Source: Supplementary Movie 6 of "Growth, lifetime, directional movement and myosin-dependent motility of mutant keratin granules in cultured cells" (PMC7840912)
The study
The authors film human MCF-7 breast cancer cells that stably make EYFP-tagged keratin 14 with the R125C mutation, which causes the blistering skin disease epidermolysis bullosa simplex. The mutant keratin forms cytoplasmic granules, which are tracked automatically to measure their behaviour one by one.

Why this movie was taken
It shows the motion analysis of a single, non-fusing granule in an untreated cell. Fluorescence is inverted, so darker means more keratin. Three stacked panels repeat the same image strip above a graph against time: (A) local track speed, the path length covered per minute in a sliding 8-frame window; (B) local advance speed, the straight-line distance per minute between the ends of that window; (C) the ratio of B to A. Magenta line: the analysed granule's track; green circles: other detected granules. The cell periphery is at left. Frames are 20 s apart; printed clock 00:00 to 30:40 min. Scale bar 1 µm.

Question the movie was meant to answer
How do the speed of a single granule and the straightness of its path behave over time?

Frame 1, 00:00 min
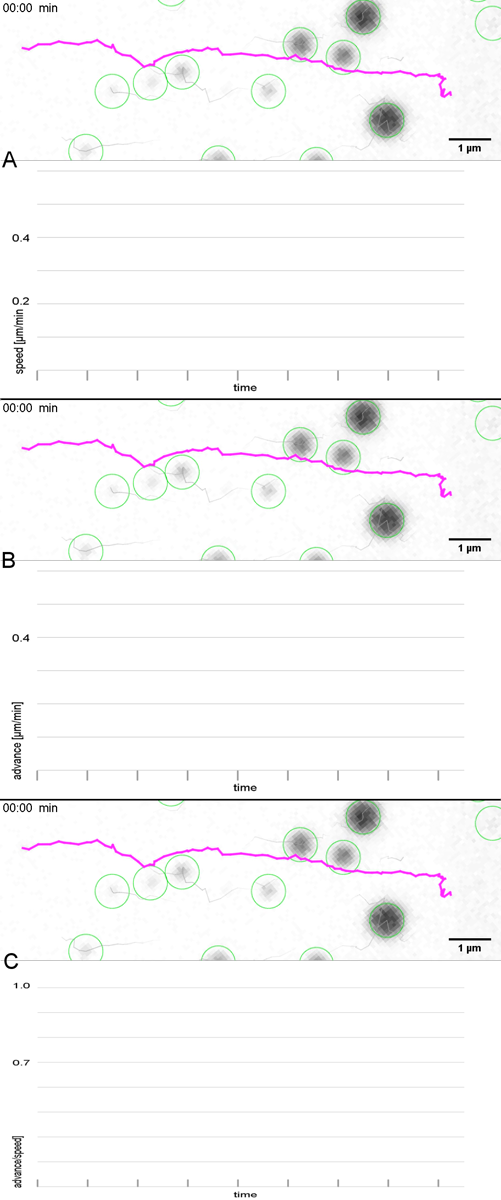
In these MCF-7 cells, keratin 14 carrying R125C, a change at the start of its rod domain, collects in discrete cytoplasmic granules. Normally, type I keratins such as K14 pair with type II partners and assemble into long filaments that brace the epithelial cell. In other studies, mutant granules arise near the cell edge, drift inward largely with actin flow, grow by adding subunits or fusing, and then dissolve to recycle soluble keratin. The analysis asks whether one non-fusing granule travels steadily or wanders: path speed counts all movement, advance counts net displacement, and their ratio approaches 1 when the path is straight.

At time zero the cell already holds separate, rounded granules. Those nearest the periphery contain little EYFP-keratin, while several deeper ones are much denser, which fits growth during inward transport, although a single frame cannot show that history. The analysed granule is not yet distinct at the peripheral end of its track, so it is probably just forming or too faint to see. Its pre-drawn route spans about 10 µm, mostly direct but ending in a small tangle, suggesting sustained transport followed by local wandering if it runs inward. The graphs are still empty, so its speed is unknown.

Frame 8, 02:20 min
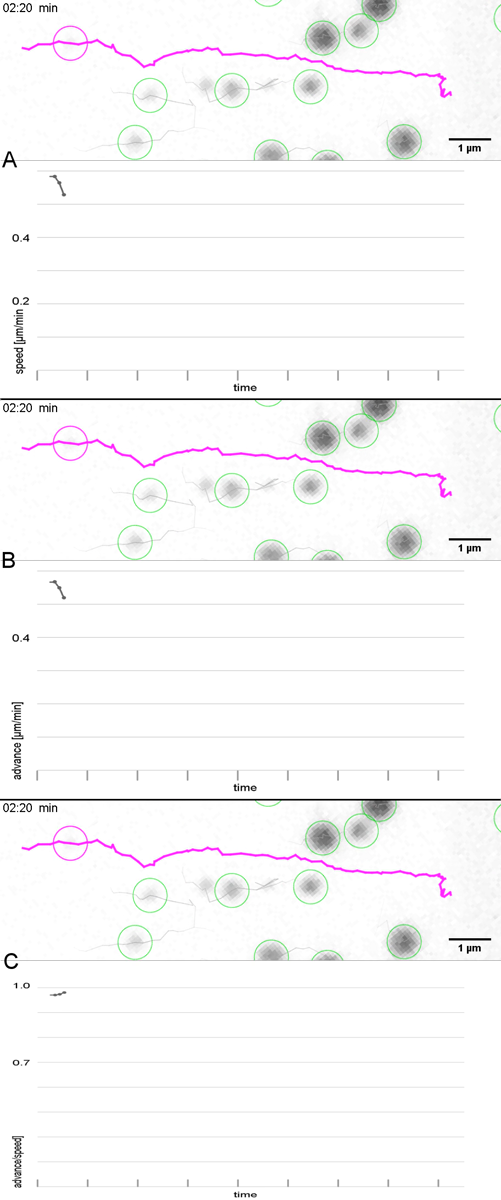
The cell is now carrying the analysed granule inward from the periphery. It is first detected at 00:20 and has since covered just over 1 µm, which confirms the inward direction suspected earlier. Its keratin signal is still barely visible, consistent with a young particle holding little mutant keratin. Path speed eases from about 0.58 to 0.53 µm/min and advance falls almost in parallel, so the ratio stays near 0.97: the granule is slowing slightly, not wandering.

Neighbouring granules also drift inward. Faint peripheral ones move roughly 0.4–0.5 µm/min, while the denser, deeper ones move at about half that. Shared direction with slower motion further in fits passive carriage by retrograde actin flow, although actin is not labelled here and motor transport is not excluded. One dense deep granule loses signal, perhaps by shedding subunits or by leaving focus.

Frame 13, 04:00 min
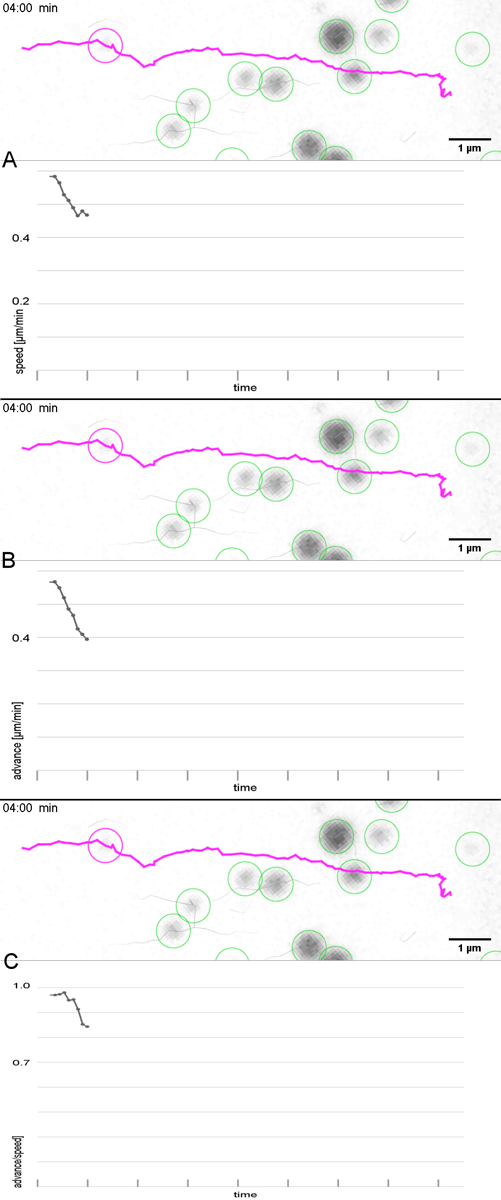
The analysed granule keeps moving inward but less directly. It covers about another 0.8 µm, with a brief stutter around 03:00–03:20. Path speed falls to about 0.47 µm/min then levels off, while advance keeps dropping to about 0.40, so the ratio falls from 0.97 to 0.84. More of its movement is now sideways or back-and-forth as it nears a small kink, perhaps where the actin carrying it bends or local obstacles deflect it.

Several neighbours, including some deeper ones, travel inward at 0.5–0.6 µm/min while nearby dense granules move at about 0.2. The earlier idea that depth sets speed was therefore too simple; size, drag or local attachment may matter. One granule catches up with a faint, nearly stationary particle that then ceases to be separate, suggesting fusion, though the faint one may have dissolved.

A dense deep granule fades almost in place and is gone by 03:40, while nearby granules remain distinct. This favours disassembly into soluble keratin, although it could have left focus.

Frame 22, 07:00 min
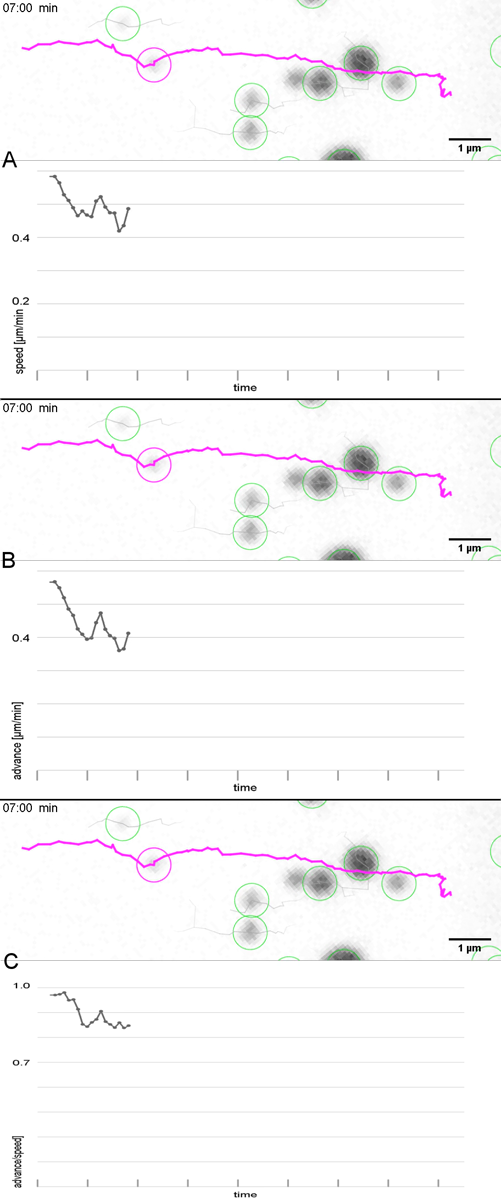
The cell keeps hauling the analysed granule inward at a fluctuating pace: about 1.2 µm in 3 min, past the small kink and down to a sharper bend. Path speed rises to about 0.52 µm/min near 05:00, dips to 0.42, then recovers to 0.49. Advance follows it (0.47, 0.36, 0.41), while the ratio peaks near 0.90 and settles around 0.85. Pace and directness partly vary together, but the granule still moves mostly forward. Position error on so faint a particle probably lowers the ratio too.

Two dense granules deeper in the cell become one by 04:40, probably by fusion. By contrast, two fainter, more peripheral granules come side by side yet remain distinct, so proximity alone does not guarantee fusion. A faint granule beside a dense one fades by 05:20, most likely disassembling, while another mid-route gains keratin signal. From 05:20 a new faint particle is detected near the periphery, consistent with continued granule formation there.

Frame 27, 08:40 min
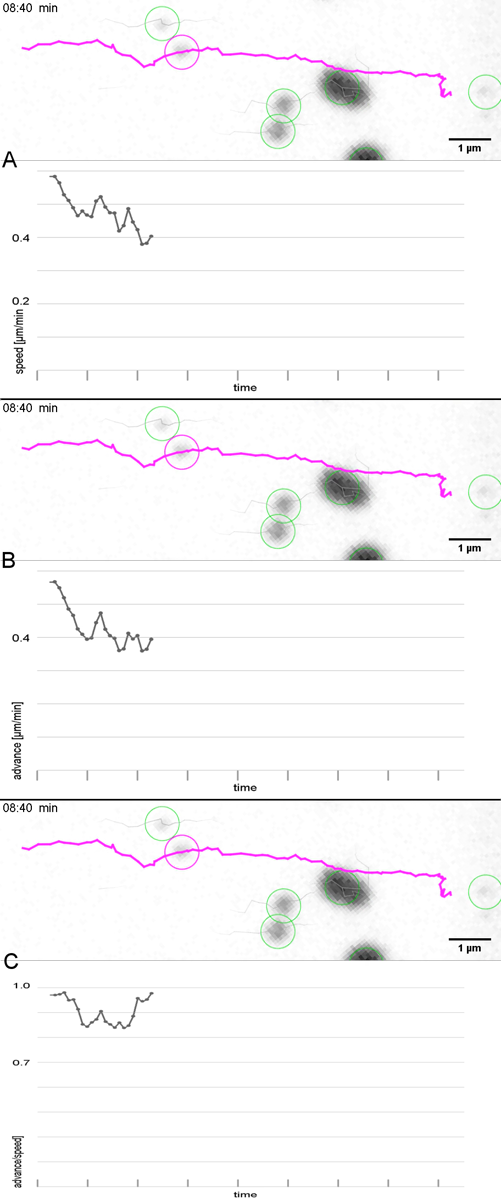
The cell now moves the analysed granule more slowly but straighter. Beyond the sharp bend, it advances about 0.7 µm inward. Path speed falls from 0.49 to about 0.38 µm/min before edging up, yet advance stays near 0.36–0.41 and the ratio climbs from 0.85 to about 0.97. Mainly sideways motion has been lost, probably as the bend leaves the averaging window. Contrary to my earlier remark, directness need not rise and fall with pace.

Deeper in, a dense granule absorbs its fainter neighbour by 07:20, then moves inward as the densest granule shifts sideways to meet it. They touch by 08:00 and form one elongated body by 08:40. This is probably fusion in progress: the mutant keratin has not rounded up, so slow mixing or simple adhesion remains possible. The fainter granule just ahead fades gradually and vanishes, most likely dissolving, while the side-by-side pair travels inward at about 0.5 µm/min, still separate.

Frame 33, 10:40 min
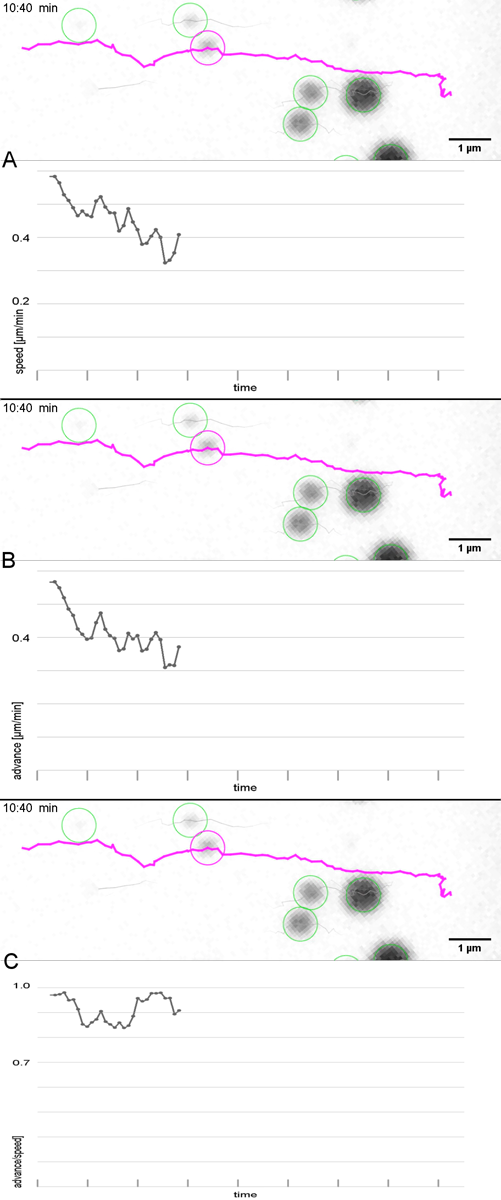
The cell carries the analysed granule about 0.65 µm further inward, with a brief slowdown. Path speed dips from about 0.42 to 0.32 µm/min, then recovers to 0.41. The slowing leaves the ratio near 0.97, so the granule moves less but just as straight. As speed recovers, advance rises less, to about 0.37, and the ratio falls to 0.90, probably because the averaging window reaches the small kink just ahead. Transport rate and path direction can therefore change separately.

A faint granule beside it travels in parallel at the same pace, keeping its spacing almost constant. This supports both riding a shared carrier, such as flowing actin, though actin is not seen.

The elongated dense body rounds up by about 09:40, favouring true fusion over adhesion: the mutant keratin remains deformable enough to remodel within one to two minutes of contact. The side-by-side pair behind it also moves inward, still separate and now slightly further apart.

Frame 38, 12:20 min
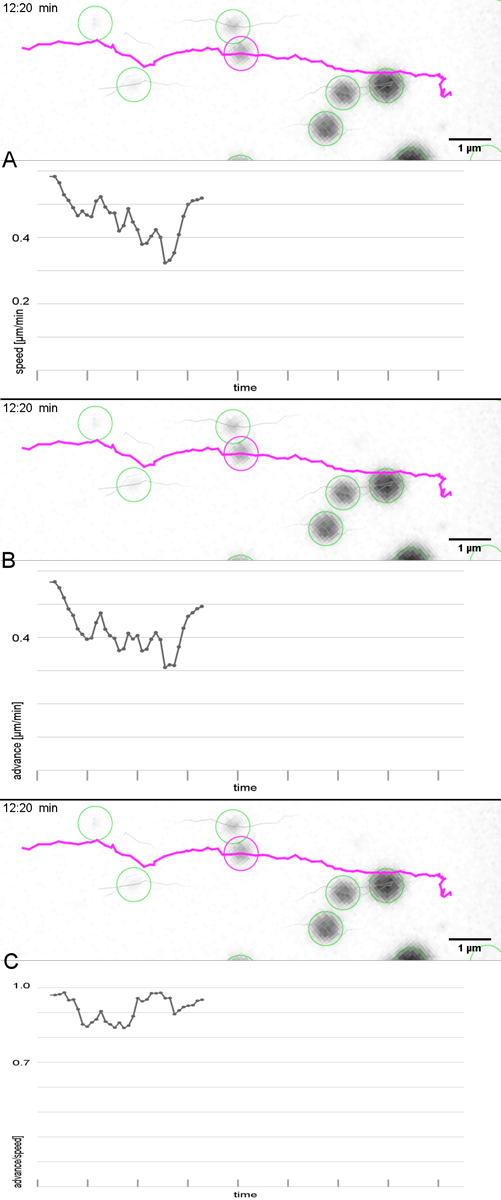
The cell speeds up inward transport of the analysed granule and straightens its path. It travels about 0.8 µm and crosses the small kink by 11:40, while path speed climbs from 0.41 to about 0.52 µm/min and advance from 0.37 to 0.49, lifting the ratio to about 0.95. Nearly all the added motion is therefore forward, probably from faster local flow or firmer coupling to it. The granule's EYFP-keratin signal is now much clearer than in its first minutes; without visible fusion, this suggests subunit addition.

The shared-carrier idea needs qualifying: the companion now moves at about 0.6 µm/min and gains on it. A faint particle first detected at 11:00 nearer the periphery also moves at about 0.6, while the outermost detected granule manages only 0.2. Such differences imply locally varying flow or attachment.

The two side-by-side granules separate further, their leading member closing on the fused granule. That body looks smaller by 12:20, perhaps compacting, losing keratin or shifting focus.

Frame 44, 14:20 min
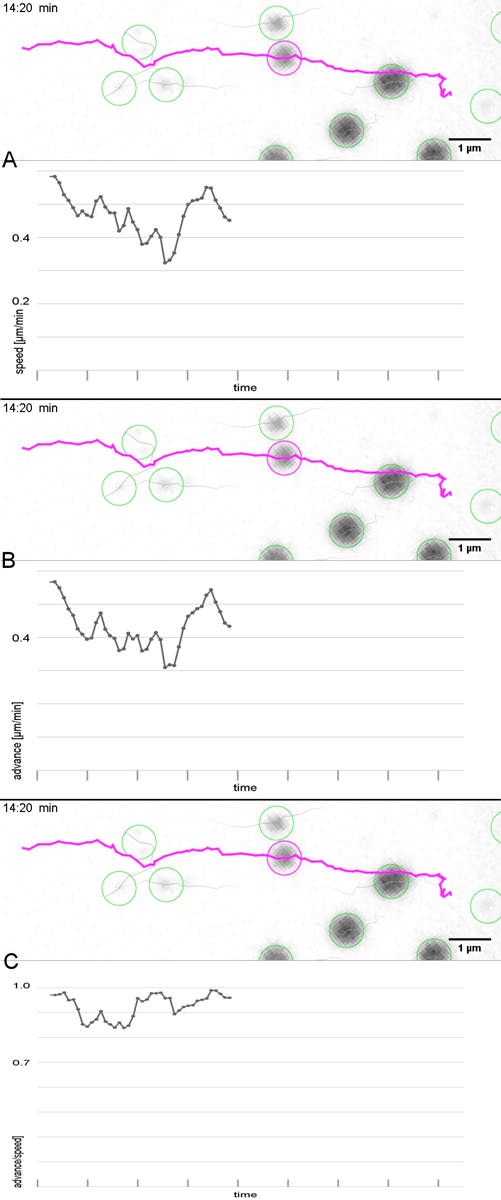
The cell carries the analysed granule inward on its straightest stretch so far, then slows it. It covers about 1 µm in 2 min. Path speed peaks near 0.55 µm/min at 13:00 and falls to 0.45, and advance mirrors it (0.54 to 0.43). The ratio rises from 0.95 to 0.99 and stays near 0.96, so the granule loses forward pace but hardly wanders. Its keratin signal keeps strengthening without visible fusion, which supports subunit addition.

The companion no longer gains: it matches this pace while the two drift slightly apart sideways, as expected if the carrying flow varies locally.

Deeper in, the former pair's leading granule catches the fused body, touching it around 13:20. They form one elongated mass at 13:40 and a compact one by 14:20, so even repeatedly fused mutant keratin stays deformable. The trailing member lags at about 0.25 µm/min, still separate.

The outermost faint particle is lost after 12:40, probably dissolved or too dim. Two others are detected nearby from 13:40, consistent with continued formation, though one could be the same particle re-detected.

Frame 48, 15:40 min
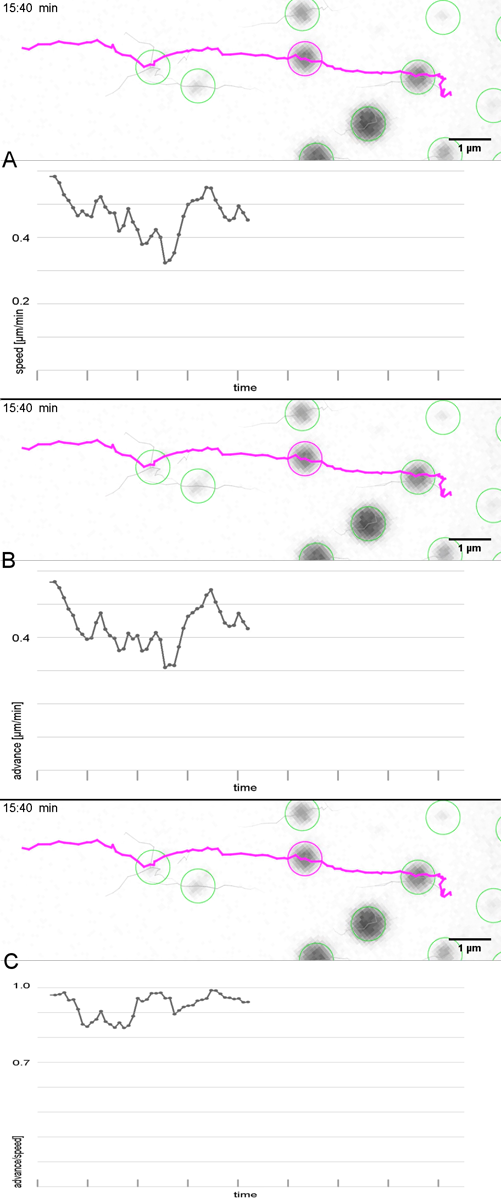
The cell keeps the analysed granule on steady inward transport: it covers about 0.5 µm, most of it forward. Path speed holds near 0.45 µm/min with a small rise to 0.5 around 15:00 that advance shares, while the ratio slips only from about 0.96 to 0.94 as the granule crosses a slight zigzag. Its keratin signal continues to strengthen without visible fusion.

Nearer the periphery, two faint young granules converge and share one detection circle from 15:20. Their keratin still forms two centres about 0.45 µm apart, so they are close or touching but have not fused. Beside them, another young granule meets an even fainter particle by 14:40, and the two form one elongated body through 15:40, possibly an early fusion.

Deeper in, the trailing member of the former pair speeds up to about 0.4 µm/min and gains keratin signal. Meanwhile the repeatedly fused body ahead shrinks and dims, and a still deeper dense granule also fades. Such opposite changes suggest growth and disassembly occur side by side, though individual focus shifts could contribute.

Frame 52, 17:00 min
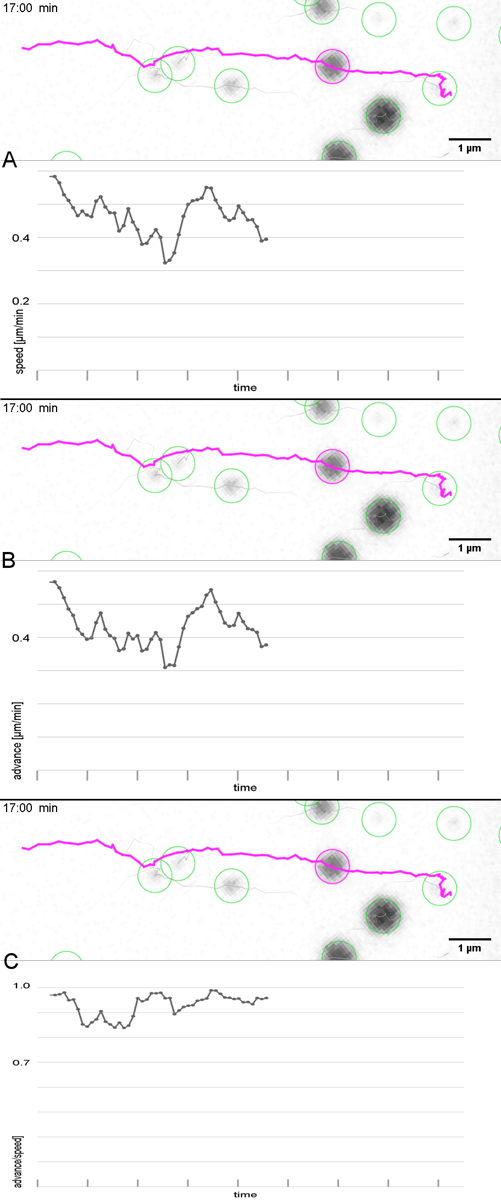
The cell keeps the analysed granule moving inward but begins to slow it. It covers about 0.7 µm, with shorter steps towards the end. Path speed falls from about 0.45 to 0.39 µm/min and advance from 0.43 to 0.38, so the ratio stays near 0.95: transport weakens without wandering. Its companion now lags, while a faint younger granule behind advances at about 0.6, again implying local differences in flow or attachment.

Just ahead on the same route, a granule loses most of its keratin signal over successive frames while still travelling inward, and another deep granule fades and is gone by 16:40. Two dense neighbours stay strong, so general defocus is unlikely and disassembly is favoured, although individual granules could have left the focal plane.

Nearer the periphery, the two young granules that shared one detection draw apart to about 0.65 µm and are detected separately again by 17:00: they met without fusing. By contrast, the elongated young body beside them rounds up by about 16:20, favouring true fusion. Merging therefore does not require large, dense granules.

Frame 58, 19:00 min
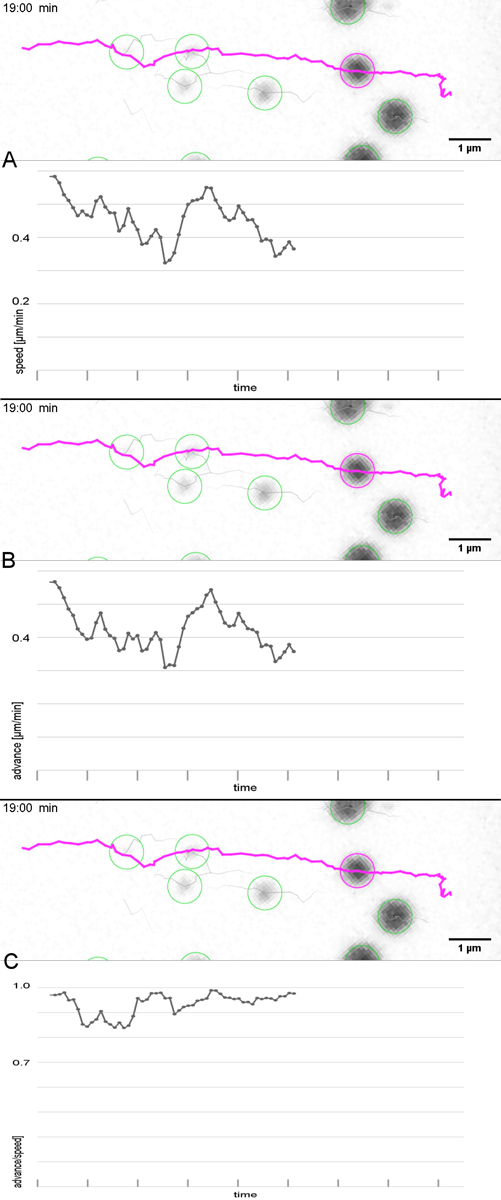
The cell moves the analysed granule at a slow but very direct pace: it advances about 0.6 µm inward. Path speed dips from about 0.39 to 0.34 µm/min near 17:40, then partly recovers to 0.37, and advance follows it closely. The ratio inches up to about 0.97, so weaker transport again brings no wandering. Its keratin signal keeps rising without fusion, while a nearby dense granule dims slightly, so a general focus change is unlikely and subunit addition remains the better explanation.

That dense neighbour covers only about 0.15 µm/min, whereas two others keep pace with the analysed granule and a fainter one behind moves at about 0.4. This fits local differences in flow or attachment.

The particle ahead on the same route drops out of detection by 17:20, and two other faint deep ones are gone by 18:40, probably dissolved. Nearer the periphery, the two young granules that met earlier move further apart, to more than 0.7 µm, and a new faint particle is detected from 18:00, consistent with continued formation.

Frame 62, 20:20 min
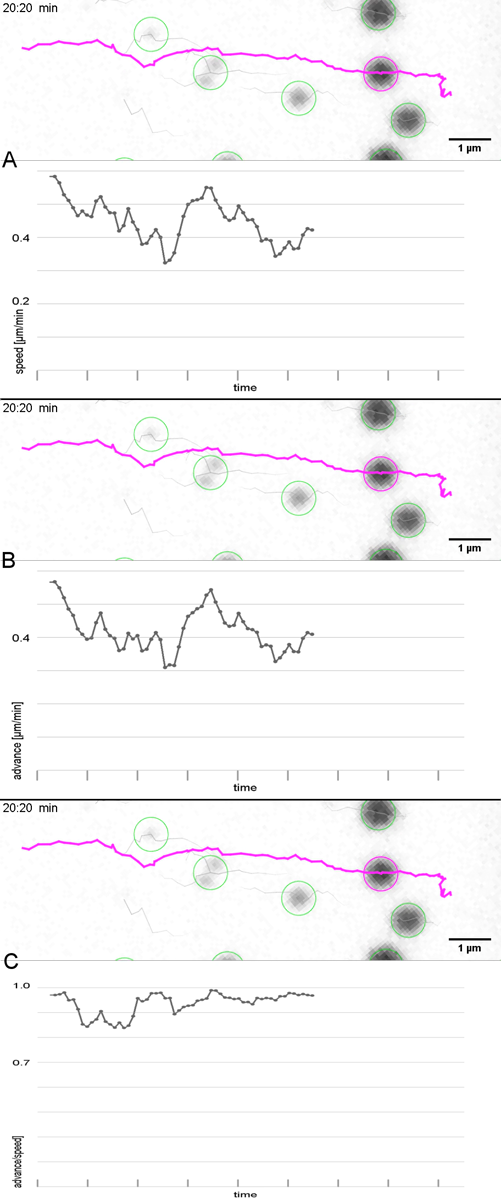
The cell speeds up inward transport of the analysed granule again without making its path less direct. The granule covers about 0.6 µm; path speed climbs from about 0.37 to 0.42 µm/min and advance from 0.36 to 0.41, mostly between 19:20 and 20:00, so the ratio stays near 0.97. Its keratin signal now looks comparable to that of its dense neighbours.

Several neighbours speed up too: the slow dense granule reaches about 0.25 µm/min, the fainter one behind about 0.6, and another dense granule about 0.55. This shared rise points to a regional change, probably faster actin flow, while the remaining spread still implies differences in attachment or drag.

Nearer the periphery, the same two young granules that met around 15:20 and parted converge again until they are detected as one object at 20:20. Their keratin still forms two distinct lobes about 0.45 µm apart, so they are touching or overlapping, but have not visibly fused. As before, the single detection alone is not evidence of fusion.

